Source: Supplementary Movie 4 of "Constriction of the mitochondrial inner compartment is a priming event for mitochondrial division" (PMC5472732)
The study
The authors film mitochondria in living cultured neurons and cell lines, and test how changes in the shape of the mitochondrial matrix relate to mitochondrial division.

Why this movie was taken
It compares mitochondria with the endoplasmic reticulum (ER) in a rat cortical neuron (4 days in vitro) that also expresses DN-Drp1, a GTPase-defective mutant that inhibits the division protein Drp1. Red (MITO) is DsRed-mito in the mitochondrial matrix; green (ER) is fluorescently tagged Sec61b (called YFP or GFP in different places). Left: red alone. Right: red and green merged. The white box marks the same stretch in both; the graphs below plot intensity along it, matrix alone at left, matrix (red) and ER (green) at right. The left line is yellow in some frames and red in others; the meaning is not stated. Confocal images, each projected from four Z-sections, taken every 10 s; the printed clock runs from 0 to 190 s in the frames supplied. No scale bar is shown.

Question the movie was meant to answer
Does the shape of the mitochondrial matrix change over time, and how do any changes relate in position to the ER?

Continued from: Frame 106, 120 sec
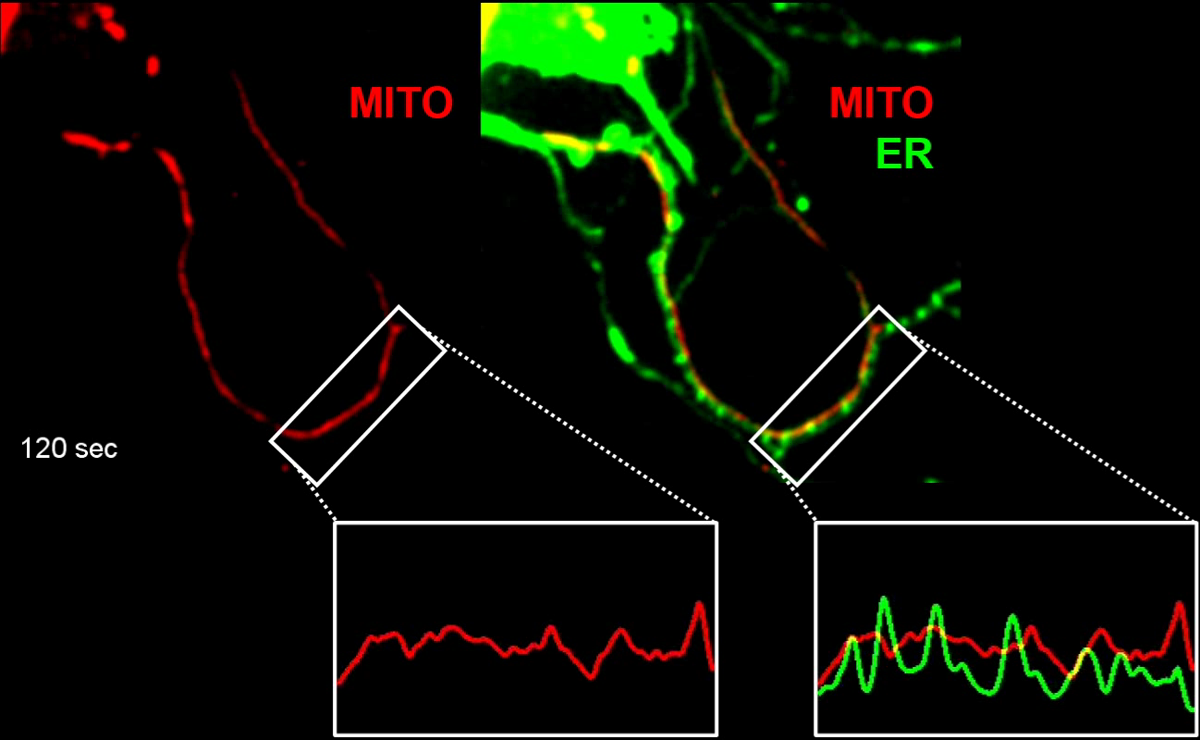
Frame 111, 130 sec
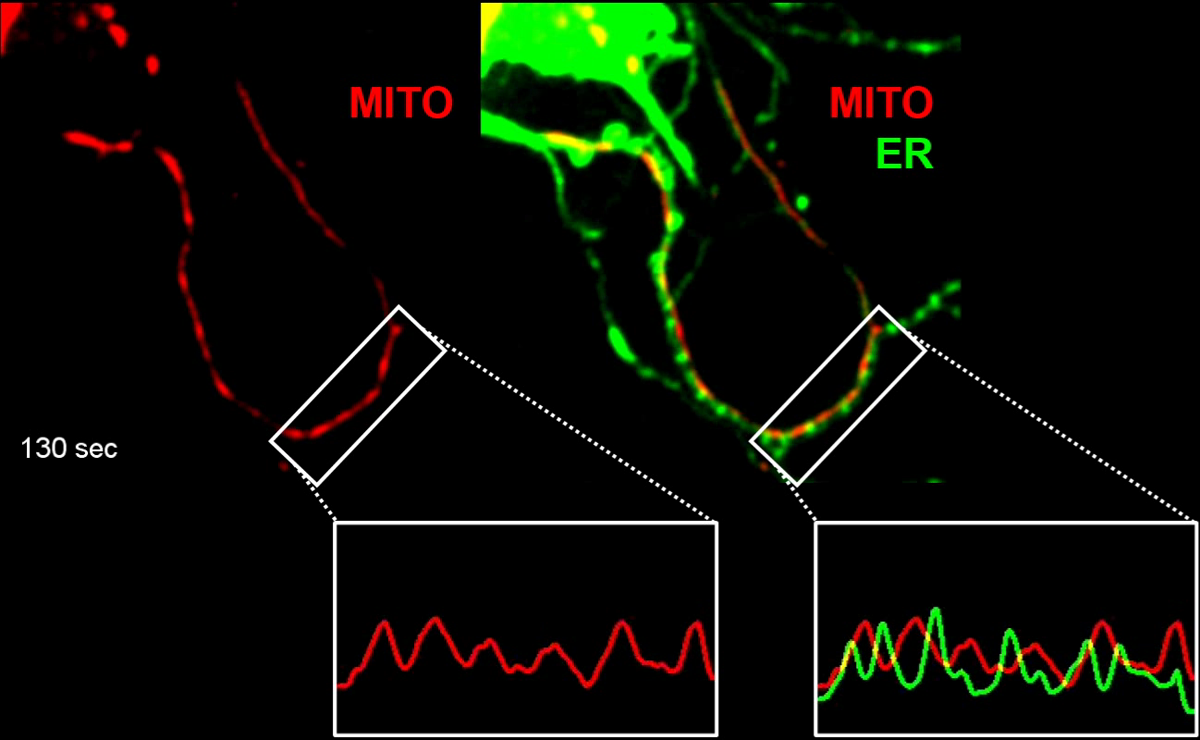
The matrix starts to bead again, more mildly, ending the relaxed phase after about 20 s. In the boxed segment the long plateau splits into separate swellings: several peaks rise as troughs between them deepen, so matrix has probably been squeezed from narrowing sites into its neighbours, as at 10 s. The necks stay visibly filled, and the box remains less uneven than during the first beading. Swellings also reappear along the neurite nearest the soma, while the far arm's thread becomes only slightly uneven and its ends hardly move. All six boxed swellings return close to the sites they held at 10 s, so the mitochondrion or its surroundings seem to keep preferred places for swelling through a smooth phase, despite DN-Drp1; division is still not shown.

The ER peaks barely move. Five of the six swellings lie between neighbouring ER peaks, and the crest that coincided with an ER peak at 120 s has shifted somaward. Yet the necks fit ER less well than at 10-20 s: two troughs sit clearly off their nearest ER peaks, and the end swelling coincides with a small one. With ER peaks this closely spaced, some alternation could arise by chance. ER may bias narrowing sites, while its constant position cannot explain the timing.

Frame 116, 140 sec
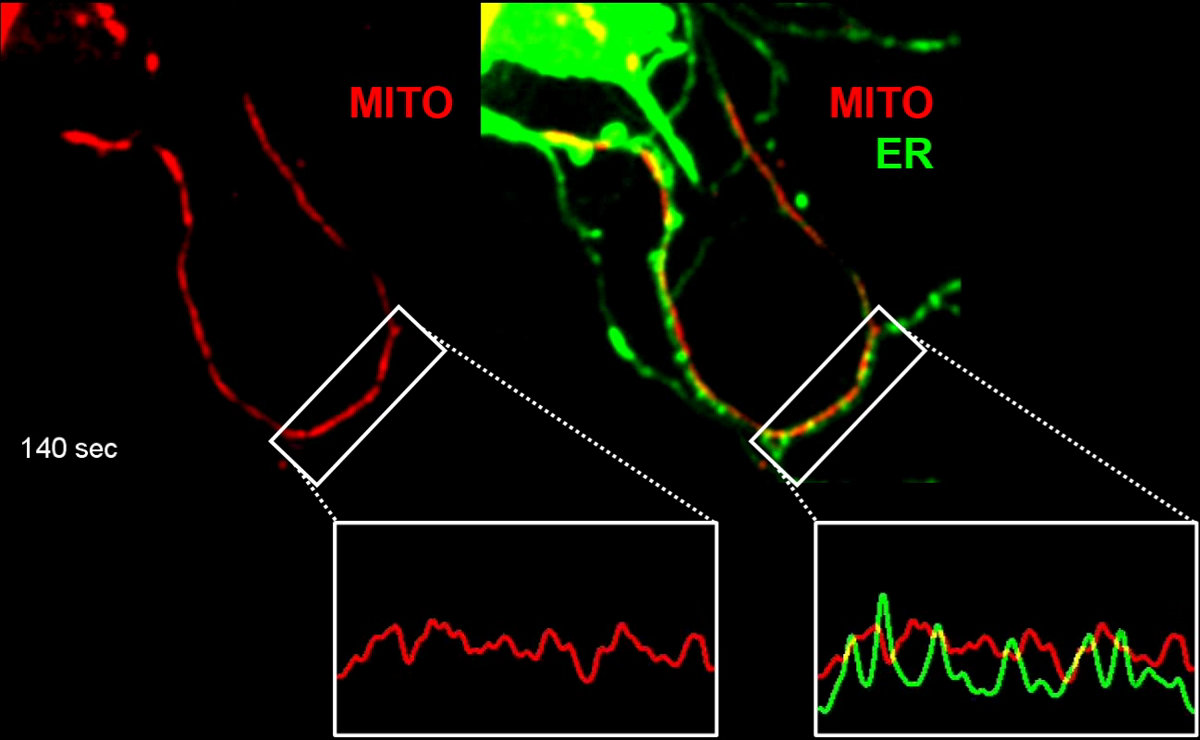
The matrix in the boxed segment partly relaxes after only about 10 s, so this second beading is briefer and milder there than the first. Several troughs refill while the end swelling falls, consistent with matrix flowing back through open necks. Most other crests barely drop, but matrix signal also brightens by roughly a fifth along the box and the nearby neurite, and around the soma too, so better focus is likelier than inflow to have kept them high. The neurite nearest the soma also smooths. The far arm's upper end, however, draws back slightly while its lower end stays put, so these stretches are not tightly synchronised: any shared trigger probably acts with local delays or strengths.

The ER peaks keep their positions while their relative heights change. The somaward swelling's crest shifts distally until it nearly meets the tallest ER peak, with a dip just beyond. The refilled trough beside the next ER peak shows that the matrix can widen without that ER moving away. The deepest trough persists on an ER peak's flank, so recovery is uneven; division remains unshown.

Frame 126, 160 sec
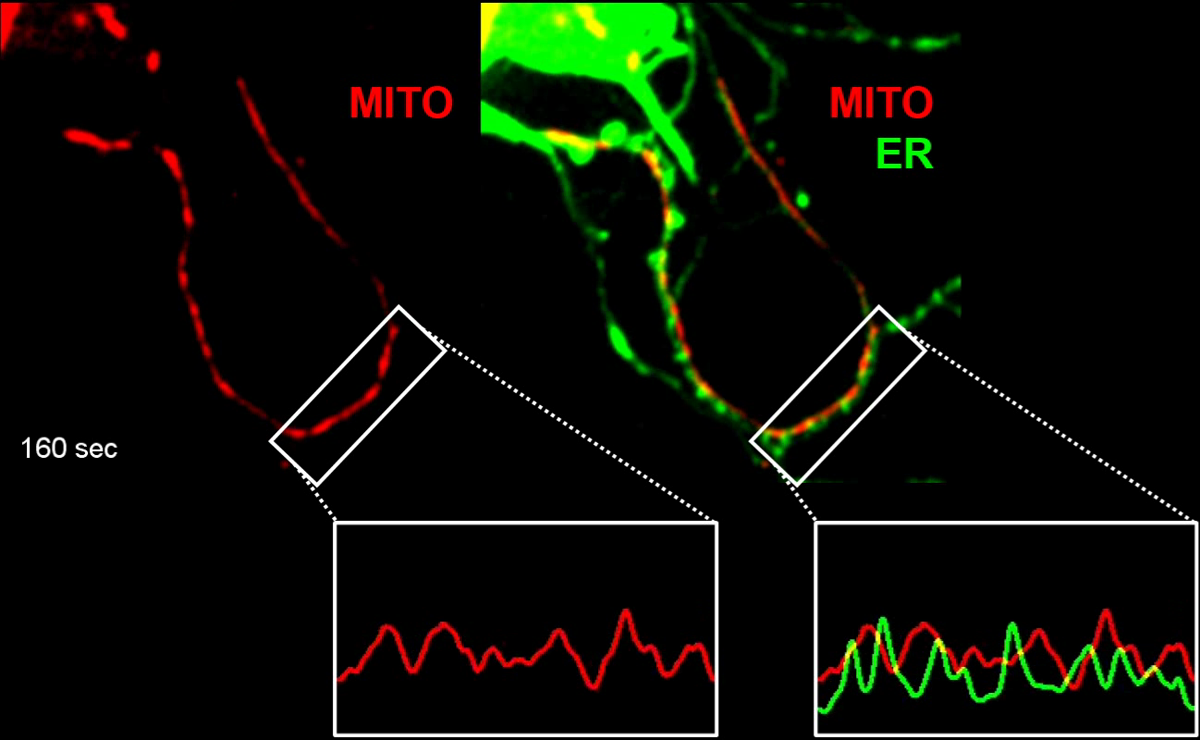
The matrix finishes relaxing by 150 s, then beads mildly for a third time by 160 s. In the boxed segment, most swellings first level into a nearly even thread, then separate peaks rise again as troughs between them deepen, as expected if matrix is squeezed into swellings through necks that had stayed open. The neurite nearest the soma smooths and re-beads too, but the far arm lengthens at its upper end by 150 s and stays long at 160 s without clear beading. Beading therefore probably starts or varies locally, which weakens the idea of one shared trigger.

The six boxed swellings return close to the places they held at 10 and 130 s, which strengthens the case for preferred sites, although their sizes differ. The ER peaks keep their positions throughout, and five swellings again lie between neighbouring ER peaks, but the end one coincides with a small ER peak and most troughs fall beside ER peaks, not on them. Lasting ER contacts could fix the pattern, but so could features inside the mitochondrion, such as its cristae or DNA. Repeated narrowing and recovery under DN-Drp1 still gives no evidence of division.

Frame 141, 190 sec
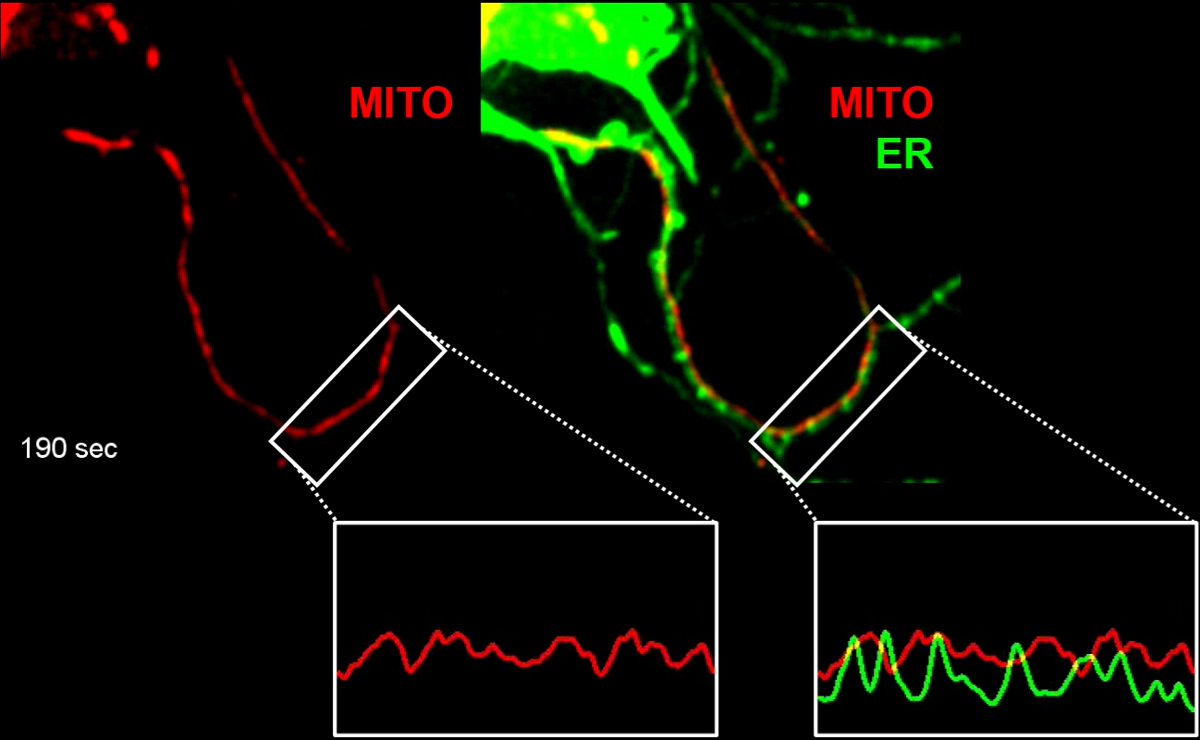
The matrix relaxes from its third round of beading, more gradually than at 100-110 s. In the boxed segment the tallest swelling falls and broadens over 30 s and the deepest trough partly refills, consistent with matrix draining back through open necks. Relief is uneven: the end and somaward swellings rise briefly before falling. Most other troughs barely fill, so outflow from the box, bleaching or focus probably also lowers the peaks. The neurite nearest the soma smooths too, while the far arm's upper end holds until 170 s, then lengthens with its lower end fixed. The gap below it persists.

The ER peaks stay in place, but the match loosens again: a matrix crest comes to coincide with one ER peak, while shallow dips remain at or just beside three others. Across the movie, the matrix narrows and recovers repeatedly under DN-Drp1, often near ER, yet ER position alone explains neither the timing nor every site. Division remains unshown.

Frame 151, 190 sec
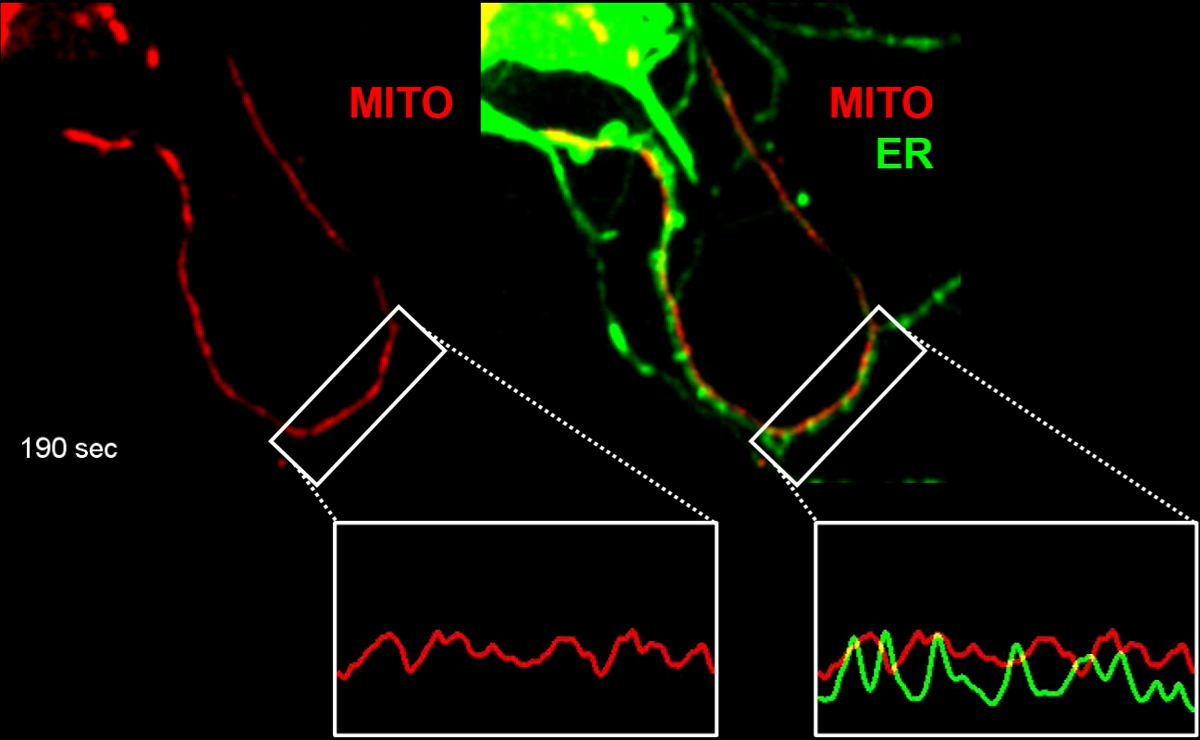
The clock still reads 190 s and neither the mitochondria nor the ER differ from the previous frame, so this is the same moment held on screen. No biological time has passed, and the stillness cannot be read as the matrix settling or the cycle of beading and relaxation ending.

The last recorded state is a mostly relaxed matrix: a thin, nearly continuous thread with shallow swellings in the boxed segment, and a persistent faint gap in the far arm. One matrix crest coincides with an ER peak; another, farther from the soma, lies just beside a second, on which there is only a very shallow dip. Both fit ER marking places where the matrix sometimes narrows without holding it narrow. Whether another round of beading would follow, the movie does not show.

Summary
In this DN-Drp1 neuron, the mitochondrial matrix switches between thread and beads beside an ER whose main peaks in the box stay in place. At 0 s the matrix is a long thread with only modest swellings. By 10 s it beads in the box and nearby neurites, with swellings rising as the necks between them thin. The beaded state lasts to 90 s while one swelling jumps at 40 s, two become one by 50 s and others slowly redistribute, probably because matrix flows through necks that are still open. At 100-110 s the necks refill and the thread returns, holding to 120 s. Two milder beadings follow at 130 and 160 s, with partial recovery at 140-150 s and by 190 s; in the box they are less uneven than the first and their necks stay visibly filled. The graph line is yellow during the strong beading and red afterwards; companion movies of this study use yellow for beaded and red for thread-like moments. Its scale seems to change with it, so positions are safer than heights. Such fast, reversible narrowing probably acts on the inner membrane, perhaps through calcium or volume changes, though residual Drp1 activity remains possible. Light is another possibility: in fission-depleted fibroblasts, laser excitation of red dyes makes reversible mitochondrial pearls (PMC11853634). Recovery here under continued imaging argues against simple accumulated light damage. Division was not demonstrated.

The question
The movie answers the first part clearly: matrix shape changes within 10 s, repeatedly and reversibly (strongly beaded at 10-90 s, thread-like at 110-120 s, mildly beaded at 130 and 160 s). It answers the ER part only partly. The match is clearest as beads first form: at 10-20 s all five main necks in the box lie on or just beside ER peaks, closer than shifted patterns usually give. From 30 s the matrix moves while the ER does not, and the match falls to about chance in most later frames. At 130 and 160 s five of six swellings lie between ER peaks, but the necks are often off them. At 40 s a long thin stretch spans ER-rich and ER-poor places alike, and at 120 and 190 s matrix crests coincide with ER peaks. ER may help choose where necks form; its steady position does not explain when, or hold them there. One neuron, without a control or contact-resolving imaging, cannot show causation.

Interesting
First, six swellings in the box come back to nearly the same places at 10, 130 and 160 s, after the thread had smoothed in between. I am confident of the recurrence in this segment, not of its cause: lasting ER contacts, cristae or mitochondrial DNA could all mark sites. Labelling DNA and contact sites together would separate these.

Second, the far-arm matrix thread shortens by roughly two fifths between 0 and 40 s, drawing back mainly at its upper end, then partly re-extends by 190 s. The whole mitochondrion may shorten, or matrix may empty from its tip. An outer-membrane marker would tell: in a companion DN-Drp1 recording the outer membrane stays even during one matrix beading and is beaded too in later ones.

Third, stretches are only loosely synchronised: all relax together at 100-110 s, yet at 160 s the box beads while the far arm hardly changes. In another companion DN-Drp1 recording some mitochondria bead while one stays smooth. This suggests local triggers, with moderate confidence. Matrix calcium, pH and membrane-potential sensors, imaged faster, could test which change precedes beading.

Fourth, one dip toward the box's far end persists from 10 s to the end, but it does not stay with the ER. It starts beside an ER peak, drifts toward the soma until about 90 s, then moves most of the way back. It could be a travelling neck or a boundary between two mitochondria; photoactivating matrix GFP on one side would test continuity.

